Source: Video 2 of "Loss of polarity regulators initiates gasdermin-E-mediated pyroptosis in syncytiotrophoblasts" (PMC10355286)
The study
The authors culture small pieces (explants) of human placenta and primary human trophoblasts. They study the syncytiotrophoblast, the single giant multinucleated epithelial cell that covers the maternal-facing surface of the placenta, and test what atypical PKC isoforms (polarity regulators) and the pro-inflammatory cytokine TNF-α do to it.

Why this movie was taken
Most of the study uses fixed tissue, so living explants were also filmed. This is a 9-week-gestation explant treated with TNF-α (the matching figure gives 0.1 ng/mL; the movie caption gives no dose). Video 1 is the untreated control. The tissue was embedded in low-melting-point agarose, cultured overnight, then treated and imaged at 37°C and 5% CO2. Oblique brightfield, 20x lens, single greyscale panel; no fluorescent marker or stain. One image every 30 min for 24 h (49 frames); no clock is printed. The red scale bar at bottom right appears to read 100 µm.

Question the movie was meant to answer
Does the look of the explant, especially its outer surface, change during 24 h with TNF-α, and if so when and where?

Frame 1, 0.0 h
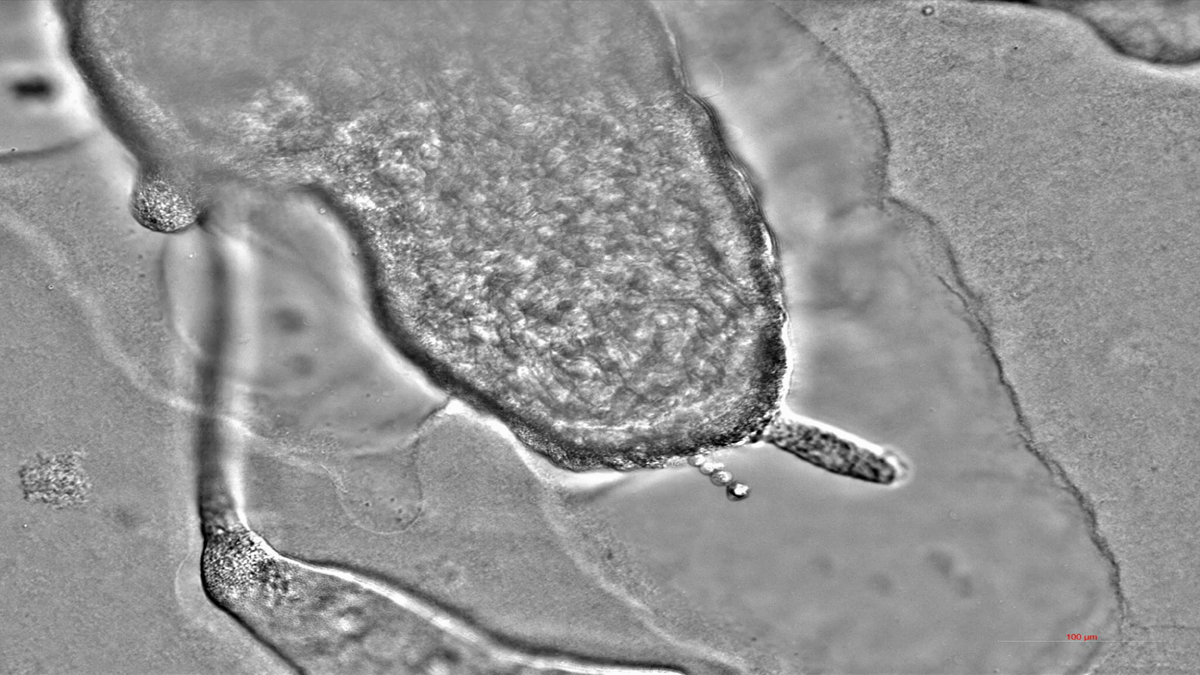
The tissue is a first-trimester chorionic villus, a finger of fetal tissue that would normally be bathed by maternal fluid and, later, blood. Its outer surface is the syncytiotrophoblast, one continuous multinucleated cell with apical microvilli that exchanges nutrients, secretes hormones and forms a barrier without lateral cell junctions. Because its nuclei do not divide, it is maintained by fusion of the cytotrophoblasts beneath it, so local damage can compromise a large shared cytoplasm. Atypical PKCs help maintain apical organisation in epithelia, and the experiment asks whether TNF-α, an inflammatory signal, disturbs this surface.

At the start, the trophoblast looks intact: it forms an unbroken, dense, finely granular rim around the large villus, closely applied to a mottled stromal core that probably contains fibroblasts, macrophages and developing vessels. Unstained brightfield cannot separate syncytium from cytotrophoblast, or resolve microvilli. A club-shaped outgrowth at the villus tip is probably a syncytial sprout, and a rounded bud sits near the base, where a slender stalk runs to a neighbouring villus. A chain of round bodies beside the tip may be blebs or shed fragments, and a faint, thin-walled round outline about 25 µm across, perhaps a pale vesicle, lies just outside the upper side of the rim. Both predate any plausible TNF-α response, so they belong to the baseline. The faint contours outside the villi are probably agarose boundaries.

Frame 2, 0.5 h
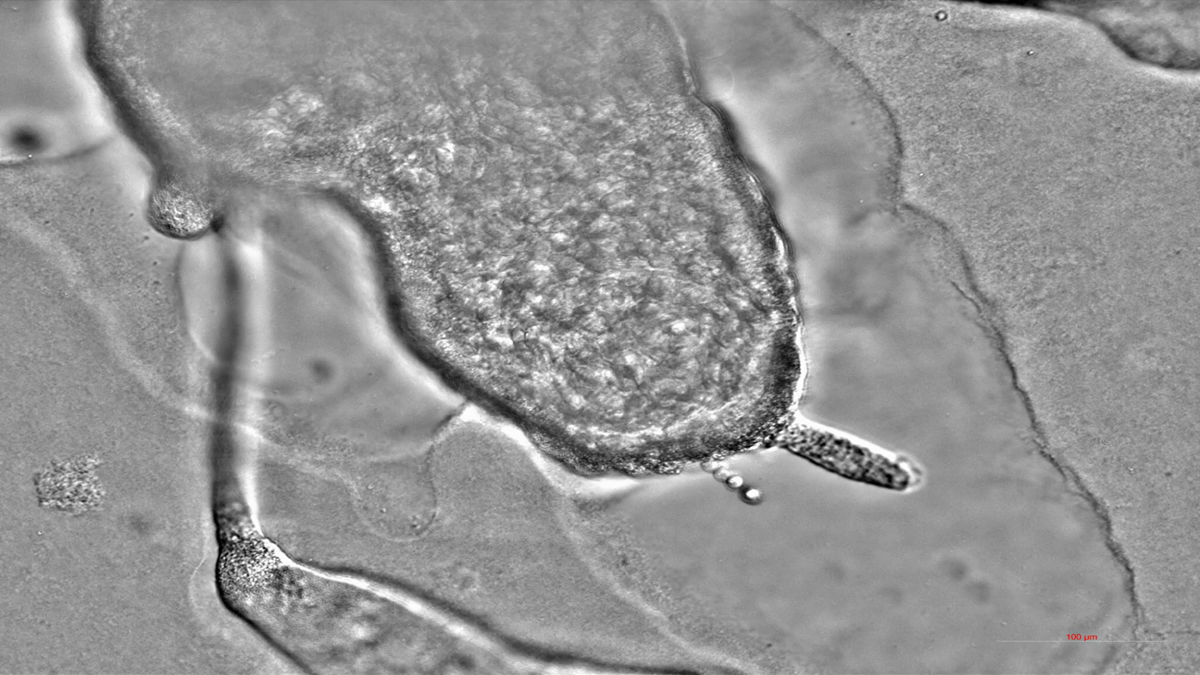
The syncytiotrophoblast shows no structural response in the first half hour. Its granular rim still runs unbroken around the villus, and the sprout at the tip, the basal bud and the stalk to the neighbouring villus keep their form. The villi and the surrounding gel contours have shifted together, so this is drift of the whole preparation, not villus contraction or growth. The slightly altered stromal texture fits a small focus change and is not evidence of cell movement. The short chain of round bodies beside the tip persists, with no clear sign of new shedding.

A quiet surface does not mean the tissue is unresponsive. In other cells, TNF-α receptors activate NF-κB and stress kinases within minutes, but changes that depend on new transcription or protein loss usually take hours, and the cytokine may first have to diffuse through agarose. Any early signalling here would be invisible in unstained brightfield.

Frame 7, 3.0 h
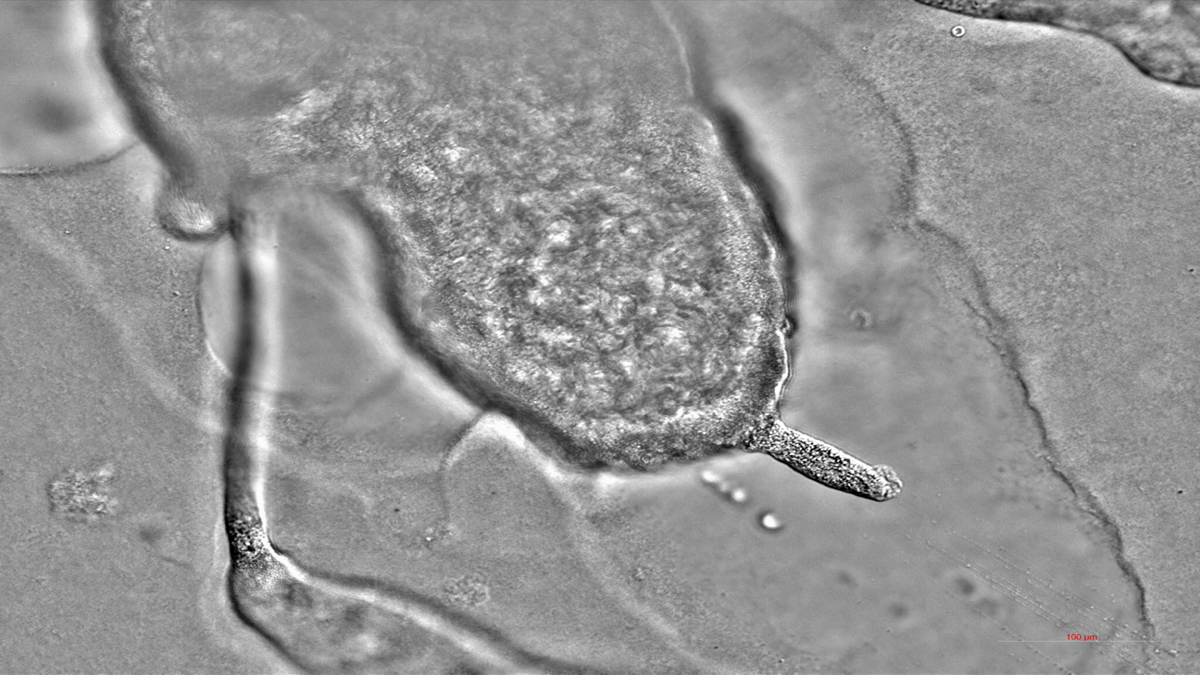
The large villus is beginning to draw back from its surroundings, while its trophoblast cover stays continuous. Its tip and sprout retreat by about 20 µm relative to the gel, starting between 1.0 and 1.5 h and slowing by 3.0 h, while the side of the rim moves inward by about half as much. The round bodies, once almost touching the rim, stay close to the gel as a gap opens, so they were probably lying outside the villus rather than being newly shed. The sprout keeps its length, so it is being carried by the villus rather than retracting itself.

Slight fluid loss or contraction of the stromal core could cause this, as could settling in the agarose, and the movie alone cannot tie it to TNF-α. From about 1.5–2 h, a small round body sits on the side of the rim near the tip, possibly a first syncytial bleb. At 1.5 h a separate small, curved body also appears in the space beside it and then keeps its place in the gel, so loose material is already collecting here. Focus also shifts, so the coarser core, softer rim and smoother basal bud are not evidence of damage.

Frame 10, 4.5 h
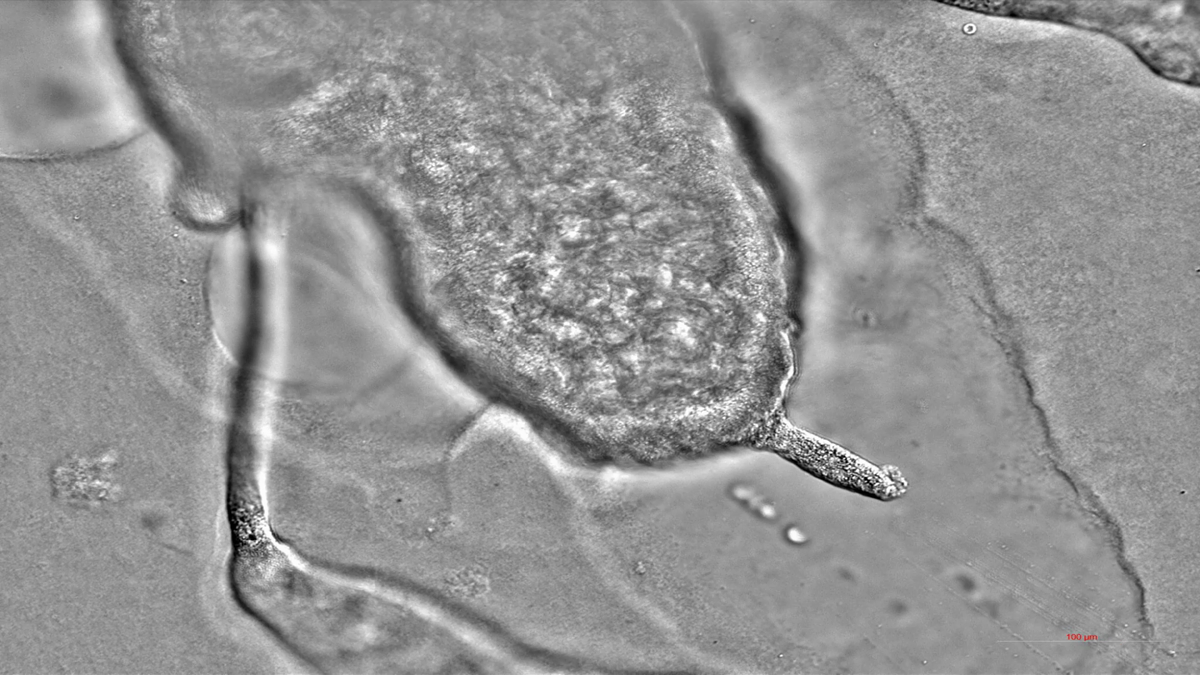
The villus has largely stopped drawing back, and its trophoblast cover is still unbroken. From 3.0 to 4.5 h, its tip and side move with the nearby gel contour, so the earlier retreat looks more like limited settling or a relaxation of the stroma than progressive contraction. The small body on the side of the rim persists without clearly enlarging or multiplying, so there is no spreading wave of blebbing. The sprout stays attached, and the stalk to the neighbouring villus keeps its form.

The loose bodies beside the tip, which had kept close to the gel, shift away from the villus between 3.0 and 4.0 h, farther than the gel around them. They probably lie in a fluid-filled space, although their changing focus could exaggerate the movement. No new fragments visibly detach.

TNF-α could already be altering transcription or apical proteins, but any such change has not yet produced visible loss of the surface.

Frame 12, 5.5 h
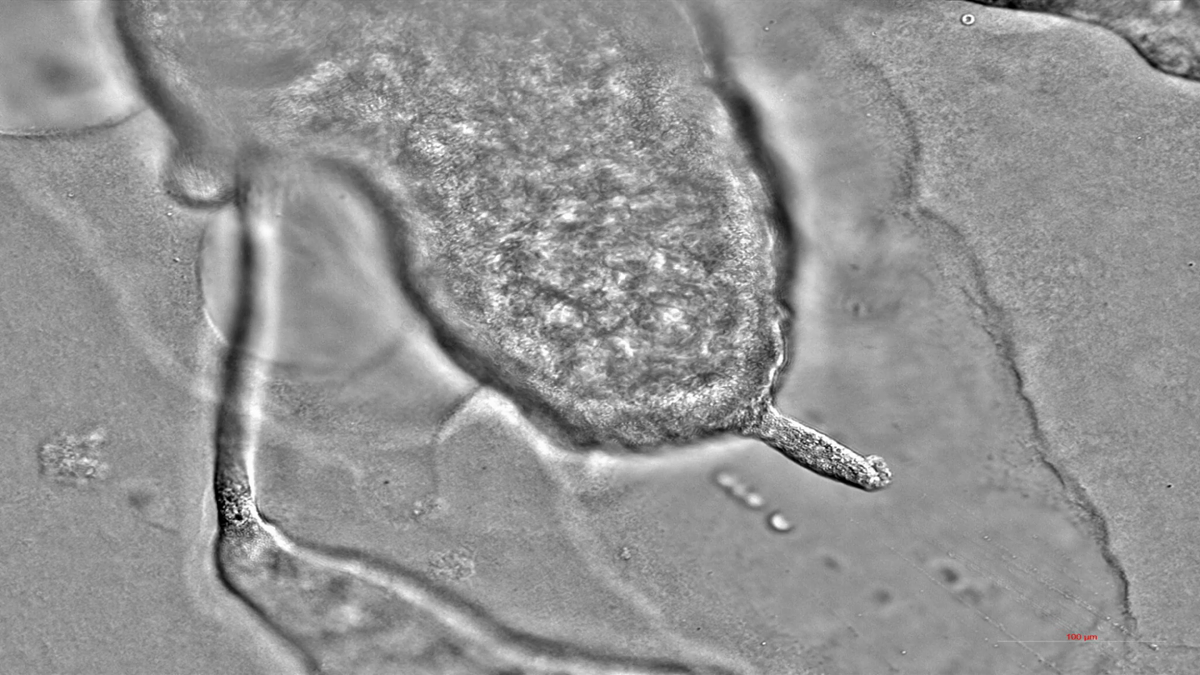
The villus holds steady between 4.5 and 5.5 h, with no visible structural response of the syncytiotrophoblast to TNF-α. Its rim runs unbroken around the tip, and the sprout keeps its length and attachment. The stalk and basal bud are also unchanged. Villus, stalk, loose bodies and gel contours are carried along together, with a slight rotation of the whole preparation, so the villus is neither contracting nor growing. The loose bodies now keep their distance from the sprout, which suggests that the earlier adjustment between villus, fluid space and gel has settled.

The small body on the side of the rim has not enlarged and is harder to pick out, which weakens the idea that it began a blebbing response. The shifting stromal mottling again follows focus.

Five hours is long enough for cytokine-driven transcription in many cells, so damage here, if it comes, probably needs slower steps such as loss of apical or cytoskeletal proteins. Changes in microvilli could still go unseen at this resolution.

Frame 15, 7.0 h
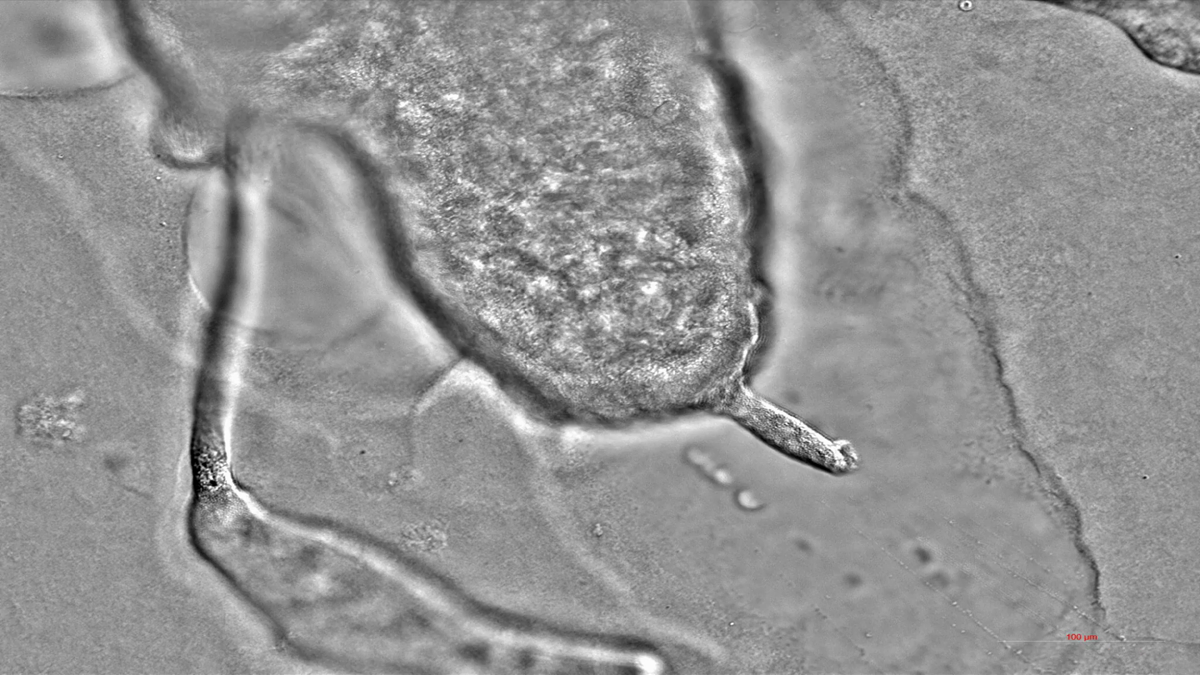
The syncytiotrophoblast still keeps its surface intact at 7 h, with no visible response to TNF-α. Its rim runs unbroken around the villus, and the sprout keeps its length, its attachment and its knobbly end, so the syncytium is neither withdrawing nor breaking up there. The small body on the side of the rim persists without growing or gaining neighbours, again arguing against spreading blebbing.

Villus, stalk, gel contours and loose bodies continue to shift and slightly rotate together. The villus tip may lag or lead the gel by a few micrometres, too little to call renewed retraction. The same drift brings the rounded end of the neighbouring villus into view; it has not grown there. The loose bodies look flatter but have not multiplied, and focus probably explains their change.

If TNF-α is already weakening apical polarity or the cortical cytoskeleton, enough of that structure remains to hold the surface in shape; early loss of microvilli would not show here.

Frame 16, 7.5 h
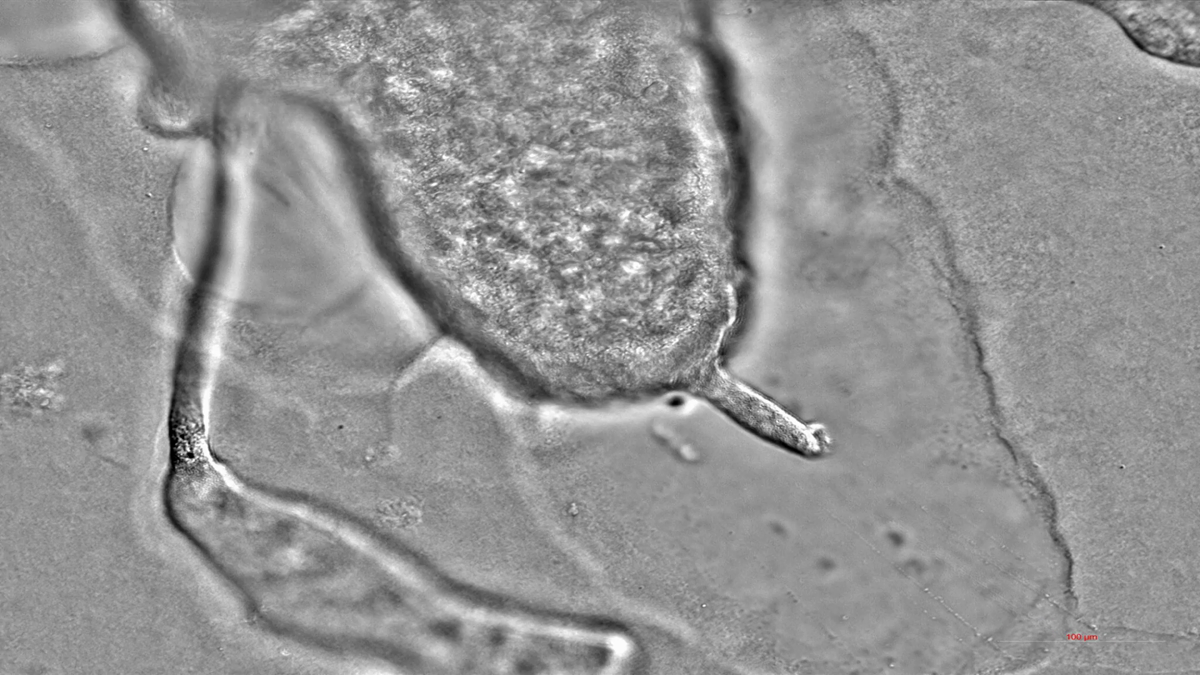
The syncytiotrophoblast remains continuous at 7.5 h, but a small, dark, round body now sits against the outside of its rim, just beside the base of the sprout, where none was visible at 7.0 h. Over the same half hour, the separate member of the loose group below the tip disappears from its place, while the other two move much less. That free body could have moved to the rim, which would support a fluid-filled space around the tip, but it would have had to travel nearly 60 µm past its neighbours. A fragment arriving from another plane, while the old body left focus, is about as likely. A new syncytial bleb is also possible, and one frame cannot decide between them.

The rim beneath shows no gap or dent, and the sprout keeps its length and attachment. Villus, stalk and gel contours again shift and rotate together, so the surface shows no general response to TNF-α. If the body is a bleb reflecting a weakened cortex, it should stay attached to the rim, enlarge or gain neighbours.

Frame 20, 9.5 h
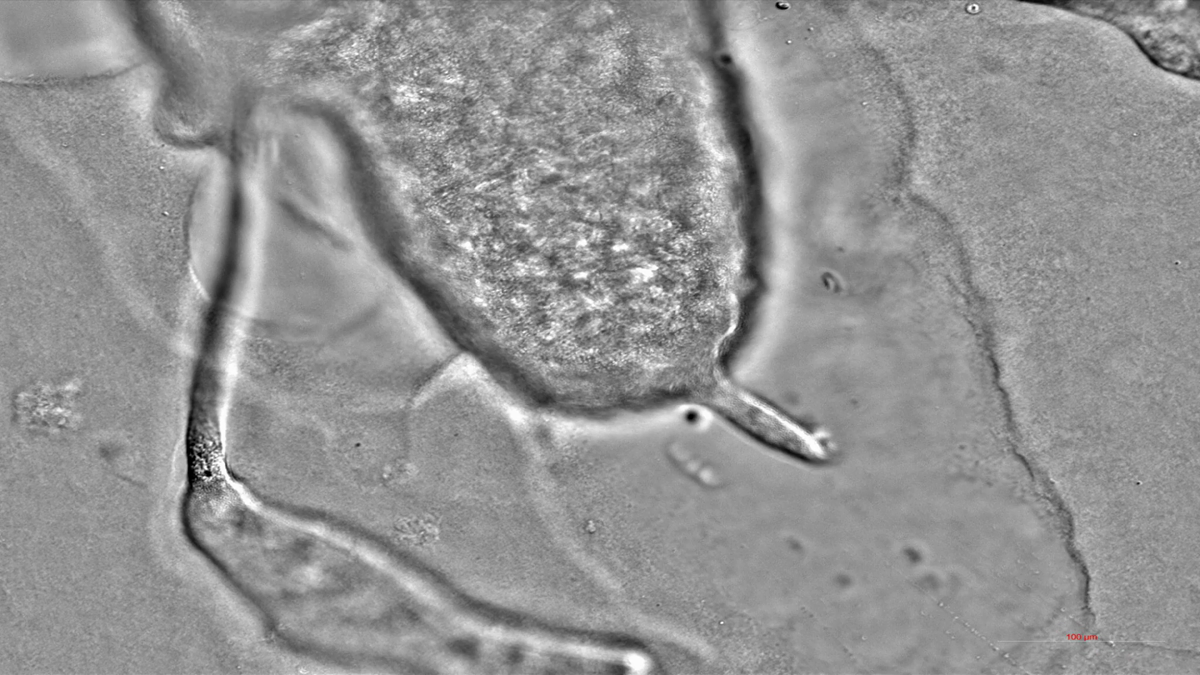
The villus is slowly drawing back again, still under an unbroken syncytiotrophoblast. By 9.5 h its tip and sprout lie about 30 µm behind their starting place in the gel, against roughly 20 µm at 6 h. Stromal contraction, fluid loss or further settling could do this. The dark body beside the sprout base does not follow: it keeps its place in the gel, and a gap opens as the villus leaves it. That makes it a free body, not a syncytial bleb.

From about 9.0 h, small dark bodies are seen near the upper part of the villus. By 9.5 h, one overlies its side rim and others lie in the adjacent space. Part of this region had drifted out of view, so their arrival cannot be timed exactly, and no frame shows one leaving this surface. Cells or fragments drifting in would explain them. Trophoblast out of view could be shedding them, but untreated explants also lose debris, so this is not yet a TNF-α effect. A dark, out-of-focus streak also becomes distinct between the stalk and the villus, so loose material is not limited to one side.

The sprout keeps roughly its length; its softer tip is probably focus.

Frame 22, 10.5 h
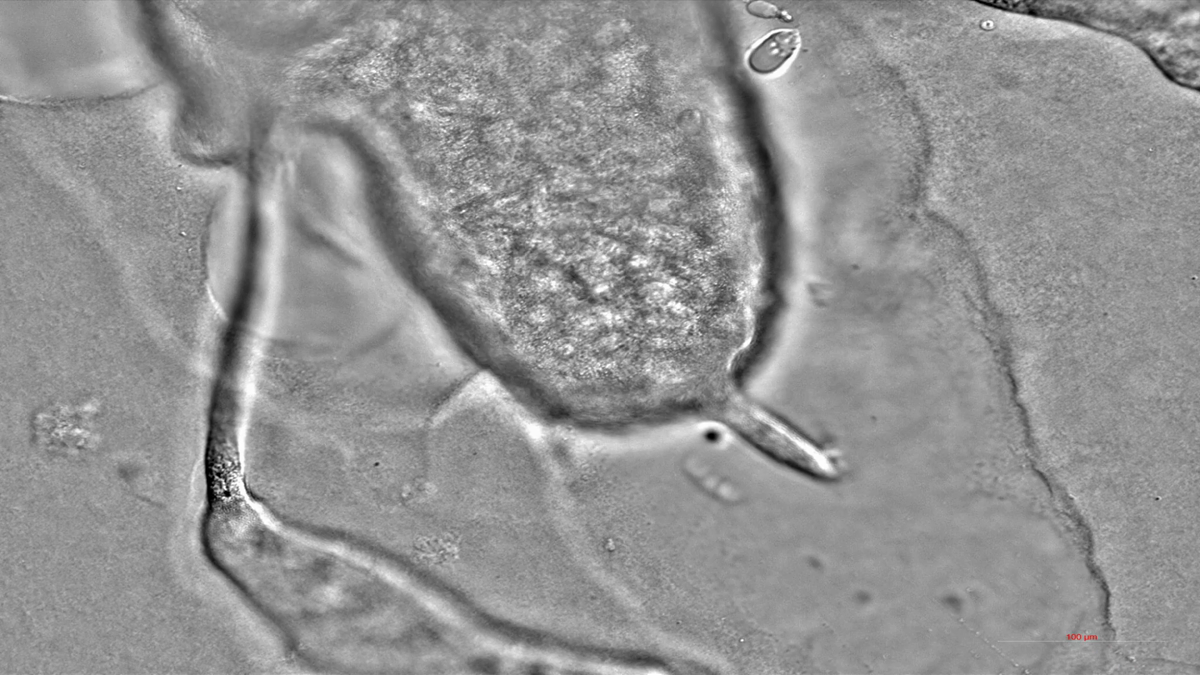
The first change that could be a real syncytial response appears between 10.0 and 10.5 h: two sharp-edged, membrane-bound ovals now sit against or just outside the rim, high on the villus side. The larger, tens of micrometres long, contains vesicle- or vacuole-like granules; the smaller ends in a tapered point. Both lie close to where small dark bodies sat at 10.0 h, so those bodies may have swollen, which would weaken my reading of them as drifting debris. Alternatively, the ovals floated in, since their attachment to the surface is not resolved.

If they are blebs, the syncytial membrane has probably come loose from its cortical actin and filled with fluid, as happens in stressed or lytically dying cells.

The rim elsewhere, the sprout and its neighbouring dark body hold steady. The free body in the side space moves toward the villus and defocuses. A rounded outline on the villus face is clearer, perhaps through focus. The change is local, and its link to TNF-α unproven.

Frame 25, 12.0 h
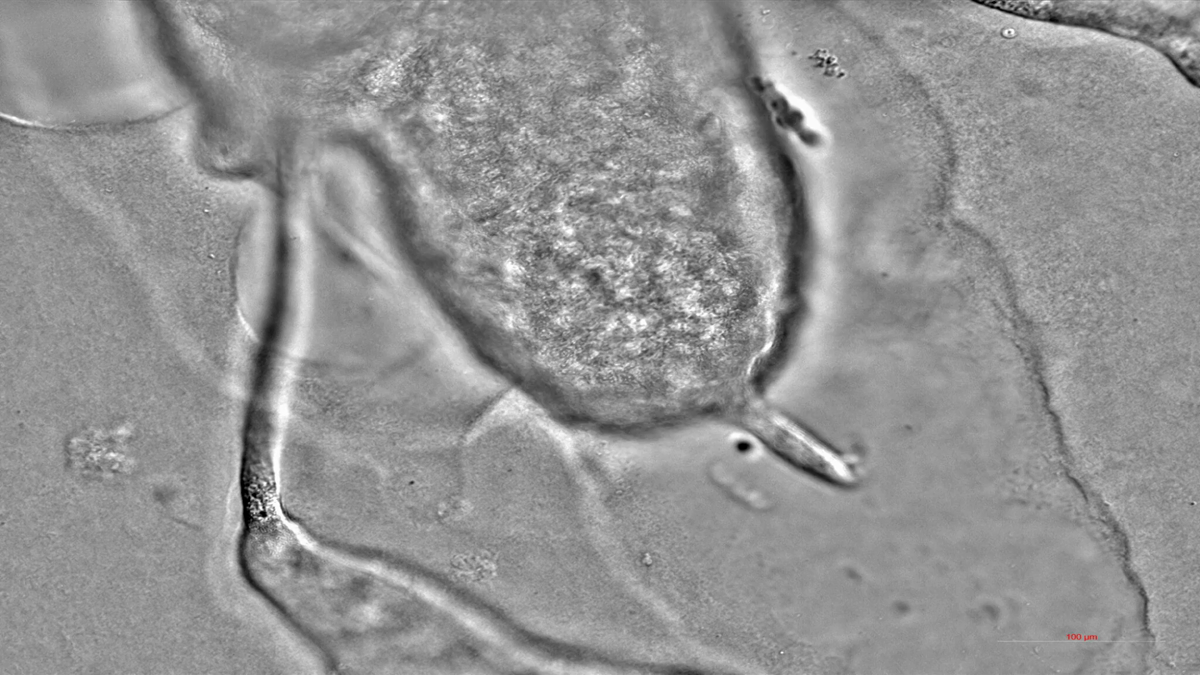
The syncytiotrophoblast has not kept the two ovals: both are gone by 11.0 h, leaving only a small dark spot on a continuous rim, where one had sat at 10.0 h. This weakens my 10.5 h bleb reading, although collapsed blebs remain possible. By 11.5 h, a rounded lobed body and a granular cluster lie just outside the rim in the same region. At 12.0 h the granular cluster keeps its place in the gel, well clear of the rim, while a dark, lobed aggregate, roughly 60–70 µm long, lies along the rim.

Such rapid turnover fits free or loosely attached material better than one growing lesion. Motile cells could explain the changing shapes: maternal macrophages are known to adhere to damaged sites on first-trimester villi (PMC8566952). Drifting or dying fragments could look the same, and half-hour sampling cannot link the ovals, the lobed body and the aggregate to one another. The aggregate could also be locally shed syncytium, though no frame shows it detaching.

The visible rim beside it stays unbroken. The villus tip continues its slow withdrawal, now about 35–40 µm from its starting place in the gel, and its sprout moves with it while the dark companion stays behind. Activity at this surface is local, with no general breakdown attributable to TNF-α.

